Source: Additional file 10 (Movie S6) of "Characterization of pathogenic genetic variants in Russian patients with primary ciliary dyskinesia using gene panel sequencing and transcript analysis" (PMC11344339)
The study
The authors examine 21 Russian families diagnosed with primary ciliary dyskinesia, an inherited disorder of motile cilia. They combine clinical examination, high-speed video microscopy of airway cells, sequencing of a gene panel and analysis of mRNA transcripts.

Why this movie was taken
It is one of a set with one movie per proband. It shows living ciliated respiratory epithelial cells brushed from patient PCD-#06 II1, a 13-year-old girl homozygous for the intronic variant c.2052+3G>T in DNAH5, which encodes an outer dynein arm heavy chain. Whether the brushing was nasal or bronchial is not stated for this movie. Cells are in saline under a coverslip, in phase contrast with a 40x objective; there is no fluorescent marker, so colours report nothing specific. The camera was set at 124 frames per second and files were viewed in slow motion; the playback rate and scale are not given. The methods mention top and lateral views. The first and last frames show different fields, so the file may join several clips.

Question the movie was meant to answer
Do the cilia of this patient move, and if so, what are the pattern, stroke shape and coordination of their beating?

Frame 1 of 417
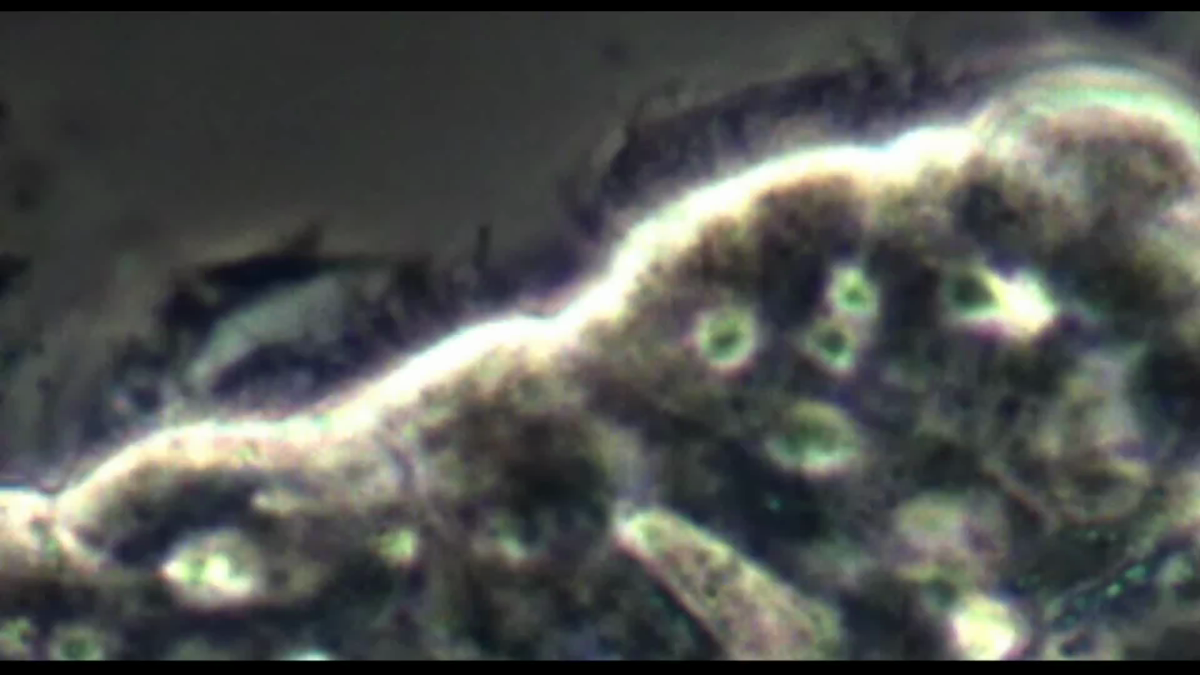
This is a strip of living airway epithelium seen from the side. Multiciliated cells stand shoulder to shoulder, and their cilia project from the apical surface into the saline. In a healthy airway each cilium is driven by dynein arms that slide the axoneme's microtubule doublets past one another. The outer arms supply much of the power and set beat frequency, while the inner arms mainly shape the bend. Neighbouring cilia then beat in metachronal waves that carry mucus along. This girl's homozygous DNAH5 variant lies beside a splice donor site, so it probably disrupts splicing and deprives the outer arms of a heavy chain. In other DNAH5 patients, cilia are typically immotile or only flicker, and the movie tests whether hers do the same.

The cells have built cilia: a dense fringe lines much of the apical border, consistent with outer arms being dispensable for ciliary assembly. Some shafts stand upright while others gather into tufts, and a translucent body, perhaps mucus or shed cell material, lies among the cilia on the lower stretch. A smooth dome without obvious cilia bulges at the upper end, possibly a bleb from brushing or a non-ciliated cell. One still cannot distinguish paralysed cilia from beating ones, so motility remains open.

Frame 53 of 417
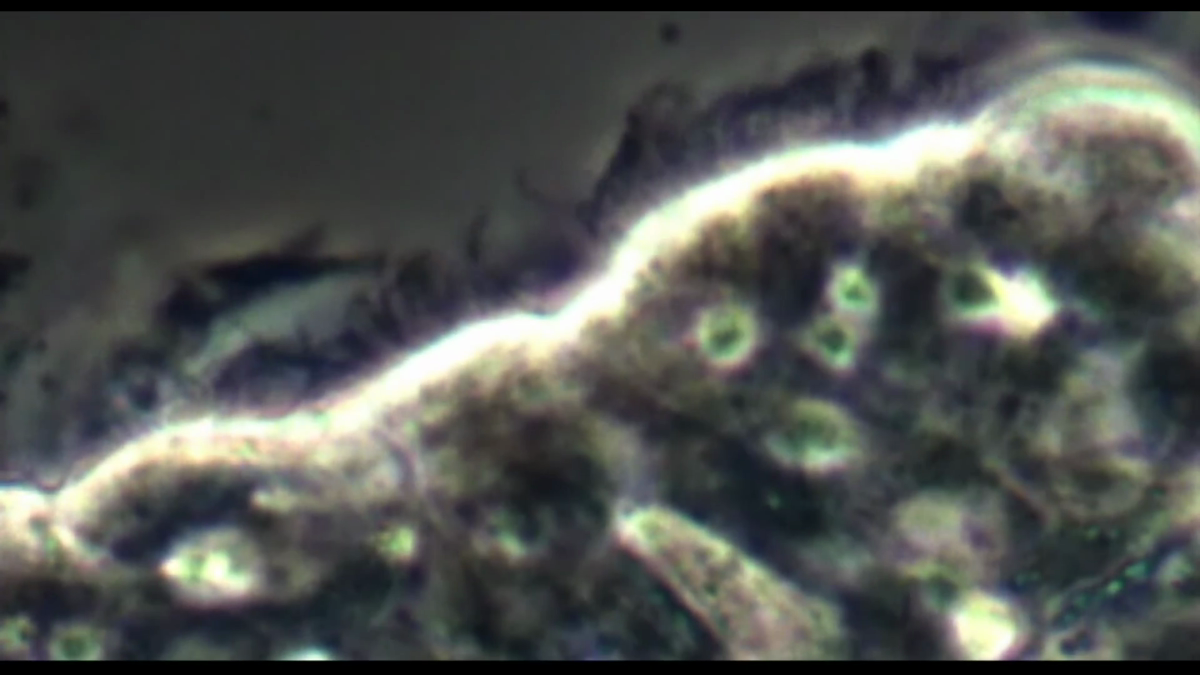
This girl's cilia are moving along both stretches, so the epithelium is not paralysed. On the upper stretch, tufts lean and re-form while the apical border and vacuole-like bodies beneath barely shift, so this is not tissue drift. Toward the dome the fringe brightens and darkens rhythmically, about once every 16–17 frames, or between seven and eight cycles per second if movie frames are unaltered camera frames. Beside the dip, an isolated shaft straightens, hooks and straightens again. The translucent body and the dark material over it stay in place, but the cilia beneath the body still stir, their tips changing along its lower edge.

The likely motor is the remaining inner arms, perhaps helped by some outer arms if the splice variant leaves a little normal DNAH5 transcript. Passive swaying in moving saline is a weaker alternative, since neighbouring stretches respond differently. No travelling wave is evident. A particle above the cilia moves toward the dome by less than one cilium length, in surges with small reversals between them. Such rocking suggests that beating cilia push the fluid, although its net advance could still be bulk drift.

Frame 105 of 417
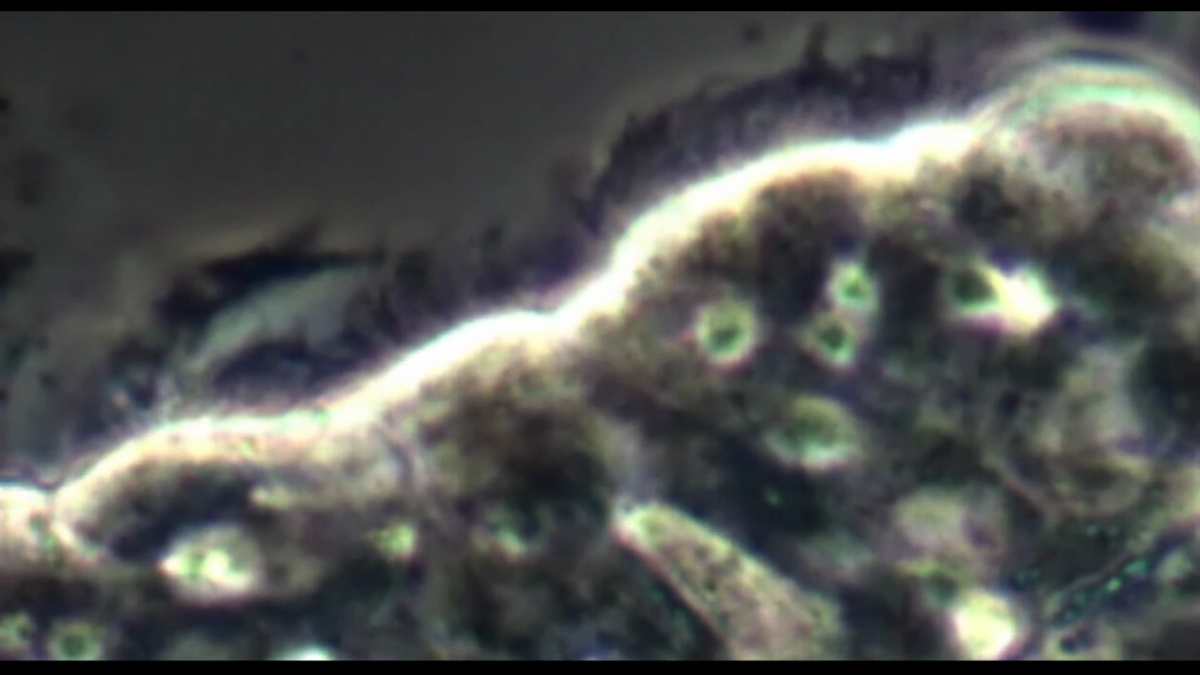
The cilia on the upper stretch keep beating, and toward the dome they do so regularly: the fringe there completes a cycle about every 15–17 frames, with tips lying against it at some moments and standing as separate spikes at others. Beside the dip, the shafts hook, straighten and cross more irregularly, over roughly 20 frames or more, so neighbouring cells do not share one clock. This back-and-forth favours active bending, probably by the remaining dyneins, over steady passive drag. The bases show little movement, which fits a reduced bend, although crowding and blur near the apical border could hide it.

Along the lower stretch, the translucent body and the dark material over it remain in place although cilia under the body continue to move, so the force is too weak to dislodge them, or they are stuck down. The free particle advances toward the dome by a little over one cilium length, in forward surges 16–20 frames apart separated by brief halts or reversals. That spacing is close to the dome-side beat, so these cilia are probably rocking the fluid. Whether they also cause the net advance is unclear, because bulk flow would add to it.

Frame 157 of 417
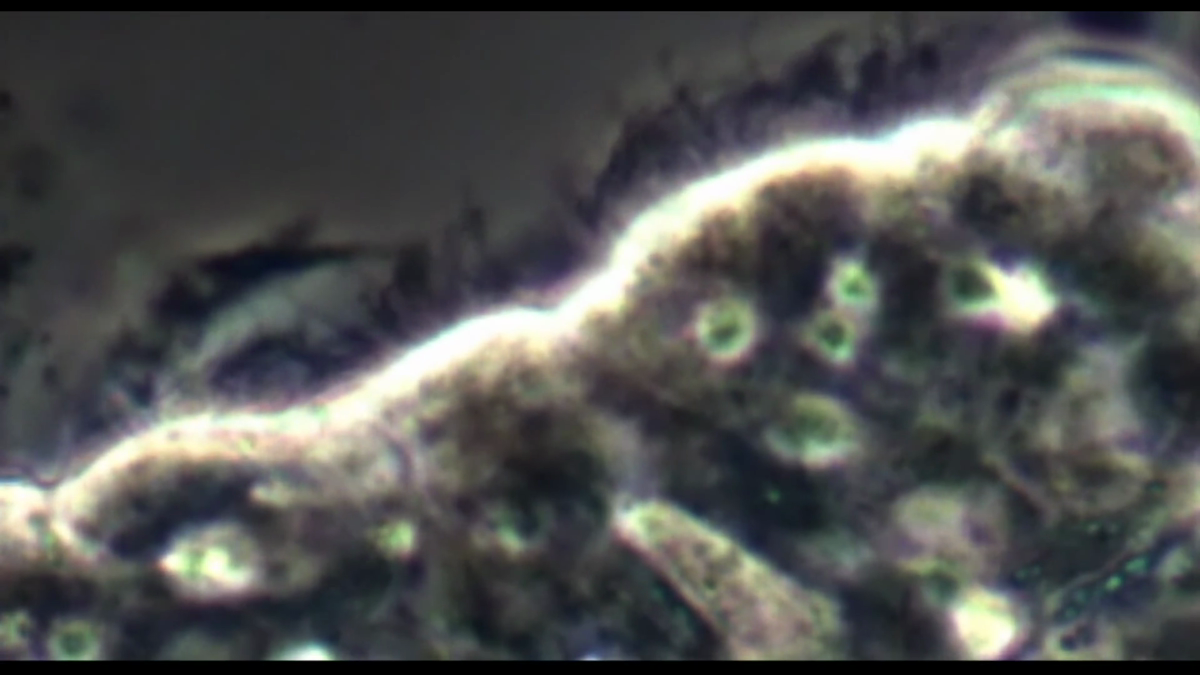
The cilia on the upper stretch beat rhythmically, not just now and then. Near the smooth dome, the fringe alternates between tips leaning along its outline and tips standing as separate spikes, about once every 13–16 frames, and it recovers the upright posture several times, including now. Repeated recovery at a steady interval means an active bend-and-return cycle, probably driven by the remaining dyneins, since steady fluid drag would hold the shafts over. The apical border and vacuole-like bodies do not rock in time with them. If these are unaltered camera frames, the dome-side cilia run at roughly eight to nine cycles per second here, not far below the mean of 10 in healthy children's nasal cilia at 37 °C (PMC7545929).

Neighbouring tufts stand at different angles and keep different times, and no ordered wave passes along them. Beside the dip, a few shafts now stand more distinctly upright, whereas the translucent body and its dark covering remain in place over moving cilia. The free particle stops advancing and rocks to and fro just above the tips until about frame 125, when it can no longer be told from the fringe. Fluid is being stirred, but transport along the epithelium remains unproven.

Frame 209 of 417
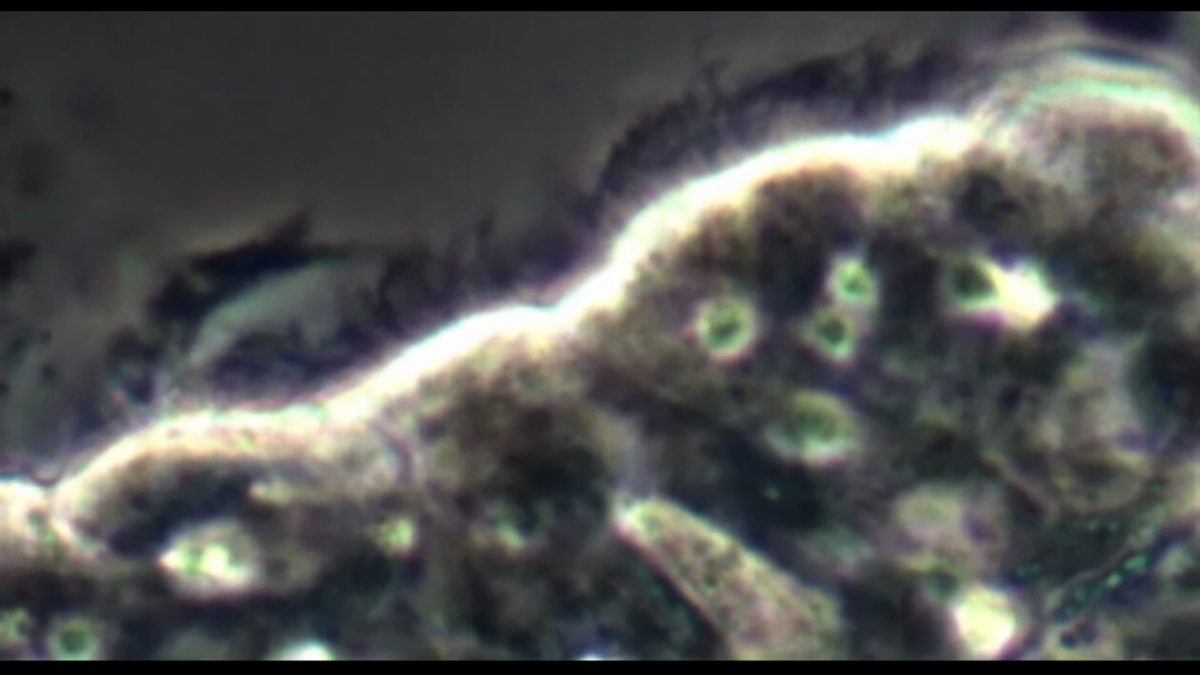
The cilia on the upper stretch continue to cycle between postures, with no sign of stopping. The separate spikes near the dome fold over into a lower, smoother fringe leaning toward it, tips stand up again, and the cilia end mostly leaning. Their cycle is less even here, with intervals of roughly 10–22 frames, while the apical border and vacuole-like bodies keep still, so the movement again belongs to the cilia and probably to their remaining dyneins. Power stroke and recovery cannot be separated.

The shafts beside the dip, upright before, now look lower and less distinct; they beat too, more slowly and irregularly than those near the dome. Farther down, cilia under the translucent body shift their tips along its lower edge within a few frames while the body stays put. The dark material over it changes outline slightly, its crest more raised and its free end shorter. The moving cilia beneath are the likely cause, although fluid could also flex this tethered flap; it is not carried away. No ordered wave or clearance is demonstrated.

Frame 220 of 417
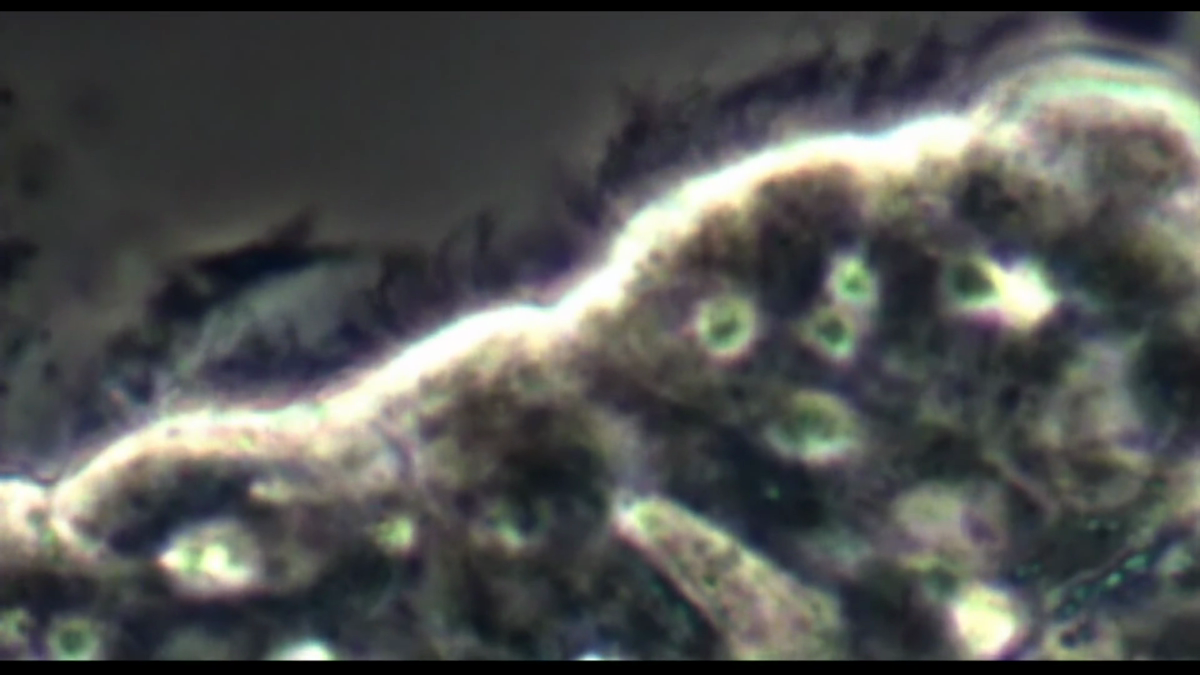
The cilia on the upper stretch pass through one part of their cycle here, rising from a leaning to an upright posture. The smooth fringe tilted toward the dome persists briefly, then separate tips emerge there by about frame 215 and stay raised. Cilia at the dip end of the same fringe begin to stand up a few frames earlier, and the shafts beside the dip also become more distinct. This closeness in time is probably chance rather than coupling, since the groups have been cycling at different rates; a shared push from moving saline is also possible.

If movie frames are unaltered camera frames, this phase takes under about 0.1 second, which fits dynein-driven beating better than slow settling. It is only part of a cycle, and power and recovery strokes remain unassigned. The translucent body and its dark flap stay in place, although the body's upper edge looks softer, perhaps because cilia shift across it. Clearance is still undemonstrated.

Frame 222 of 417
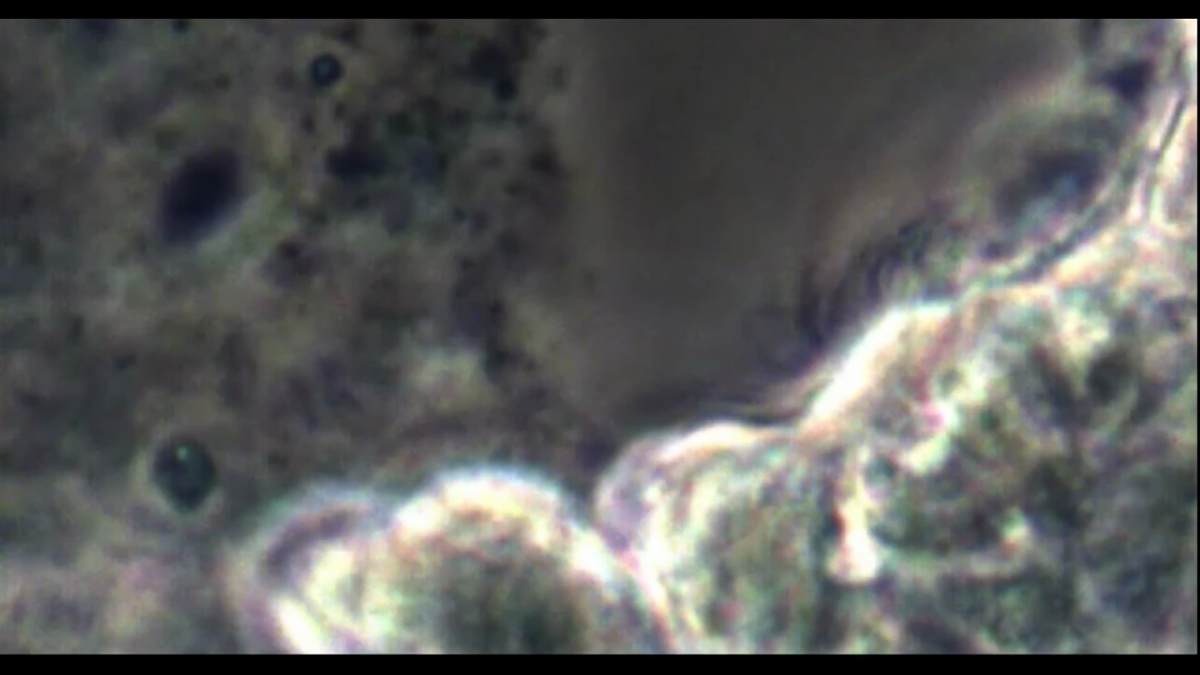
The movie cuts here to another piece of this girl's epithelium, so the difference is not a response of the cells. The first strip leaves with its cilia still upright; its last frame repeats the one before, so their apparent stillness at the cut is not a pause in beating.

In the new piece, ciliation looks patchier. A tuft of curved cilia rises from the sloping apical border, and fine dark strands lie low over the neighbouring rounded cell, perhaps cilia held flat or bent over. The bulging cells farther down show no clear fringe; they may be non-ciliated, rounded up after brushing, or carry cilia outside the focal plane. Granular material with rounded bodies lies beside them, probably mucus and shed cells. Poor clearance could leave such material, but brushing alone could also release it.

Curvature in a single frame does not prove beating, so motility must be judged afresh here. If the tuft moves, activity would extend beyond the first strip.

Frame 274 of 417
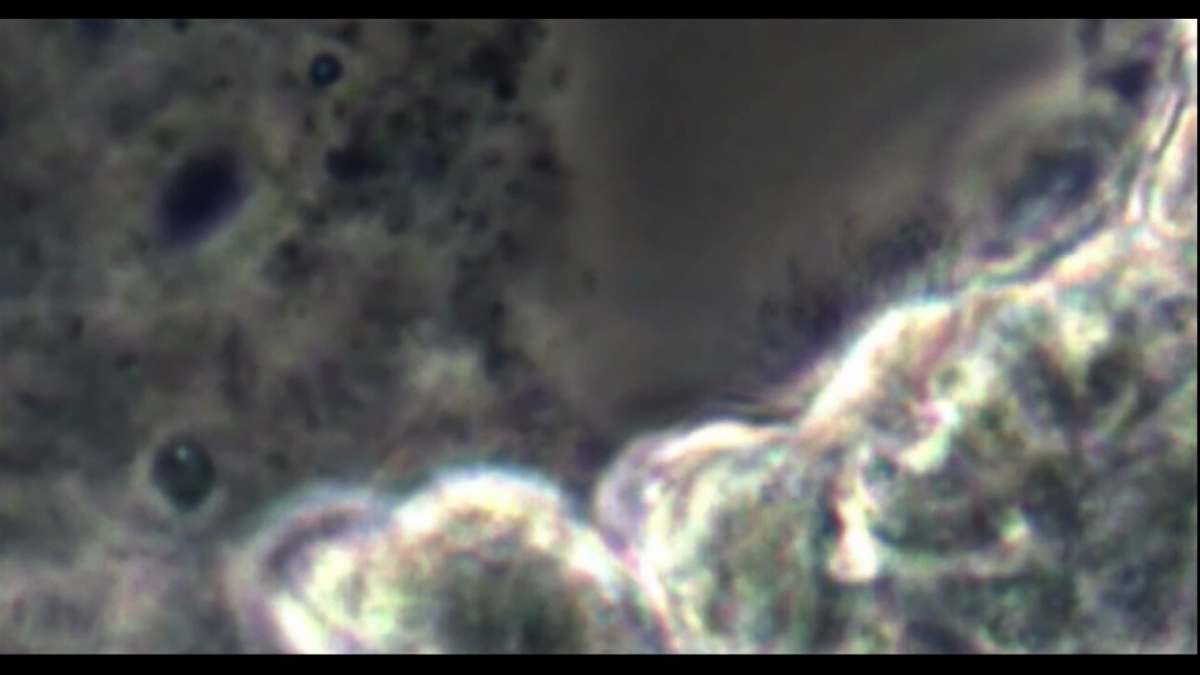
The tuft in this second piece is motile, so ciliary activity in this girl's epithelium extends beyond the first strip. Its shafts bow together into curved arcs, loosen, return to a hooked posture midway, and end as separate, straighter spikes fanned out over the apical border. The movement is smooth from one frame to the next, so the postures follow one another in order and this interval holds only about two cycles. The cell surface, the bulging cells and the granular material all stay in place, which argues against tissue rocking or bulk flow and supports bending by the remaining dyneins, probably mainly the inner arms.

The bend involves much of the visible shaft and not only the tip, so the cilia here do more than flicker at their ends. They beat more slowly than those beside the dome in the first strip; stroke direction remains unresolved. The strands lying low over the neighbouring rounded cell move no more than the cell itself, so activity looks patchy, though they may be pinned or not cilia at all. The rounded bodies and granules are not carried along; they may be stuck or too far away to feel the tuft, so their stillness does not measure its pumping.

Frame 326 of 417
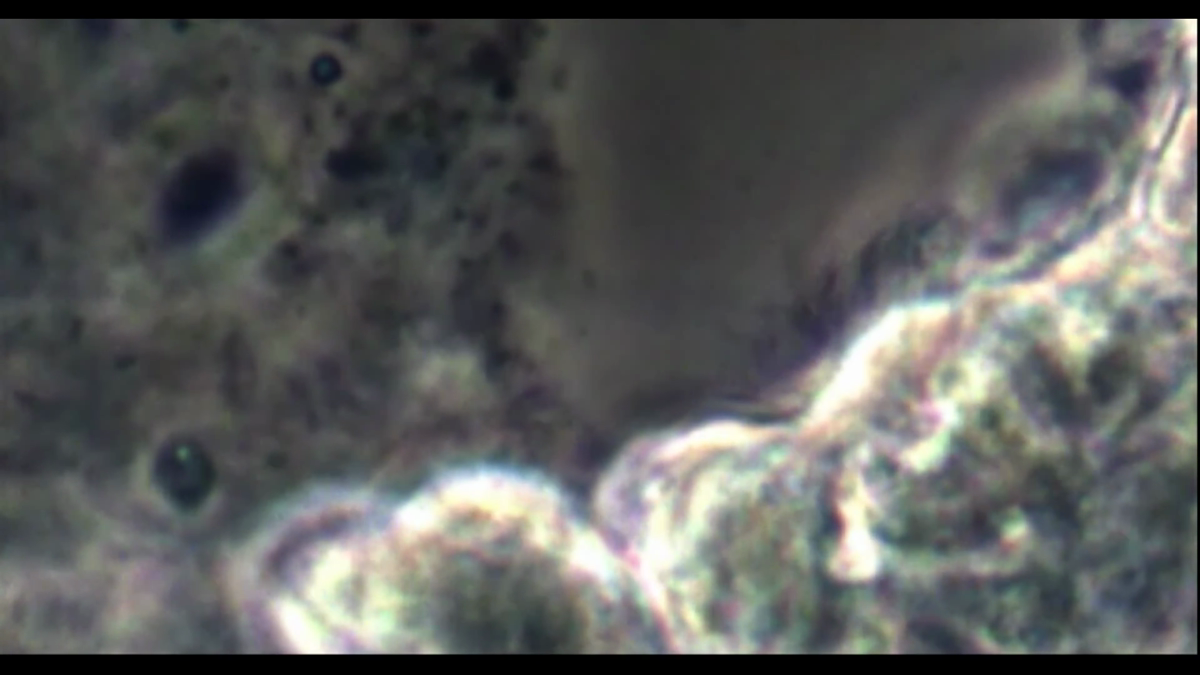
The tuft keeps bending and recovering without visible fatigue, so its cilia still have working motors. Its fanned spikes bow into arcs and hook over, loosen into a softer fringe, then stand as separate spikes again shortly before the end. They finish folded into a lower, curved brush close to the apical border. This return to an earlier posture marks repeated active beating, probably by inner arms with or without some residual outer arms. A full cycle takes roughly 30 frames, so the interval holds about two beats; if these are unaltered camera frames, the tuft beats about four times per second, well below a healthy rate.

The shafts share a broad lean at some moments and splay at others, suggesting partial coupling, but shafts only a short way apart soon fall out of step and no wave travels along them. A pale rounded body right beside the tuft keeps its outline in place, as does the more distant granular material, although the dark patch inside it pulses at much the tuft's tempo, perhaps because other cilia beat behind or beneath it. The body may be attached to the border, so weak propulsion remains unproven. The low strands over the neighbouring rounded cell still show no movement of their own, consistent with patchy activity.

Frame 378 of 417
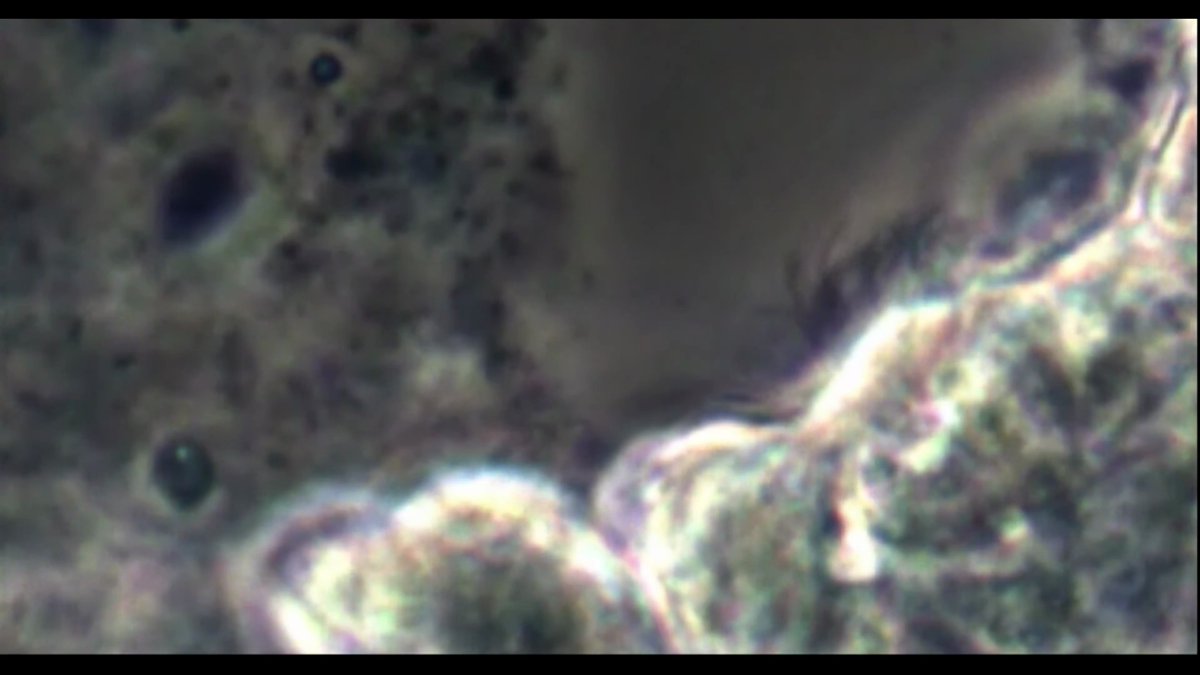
The tuft is still beating: its cilia rise out of their folded posture, fan into separate spikes midway, gather again into a lower, denser brush, and end raised with their free tips curved. The cell surface and the outline of the pale rounded body beside them hold still, so the axonemes themselves are probably bending, with the remaining dyneins as the likely motor. In this last posture the shafts at the tuft's lower edge show clear arcs through their outer parts, while their bases stay hidden in the crowd, so the full bend still cannot be measured.

Healthy children's nasal cilia average about 10 beats per second at 37 °C (PMC7545929), which would take about a dozen unaltered camera frames. The tuft's cycle of about 30 frames is more than twice as long, and because its shafts move smoothly between adjacent frames, no faster beat is hidden. On that timing its beating is slow, as expected if outer-arm power is reduced, although a cool sample or an altered playback rate would also lengthen it. The strands over the neighbouring rounded cell remain still, and nothing nearby is carried away; motility is clear, but effective clearance is not.

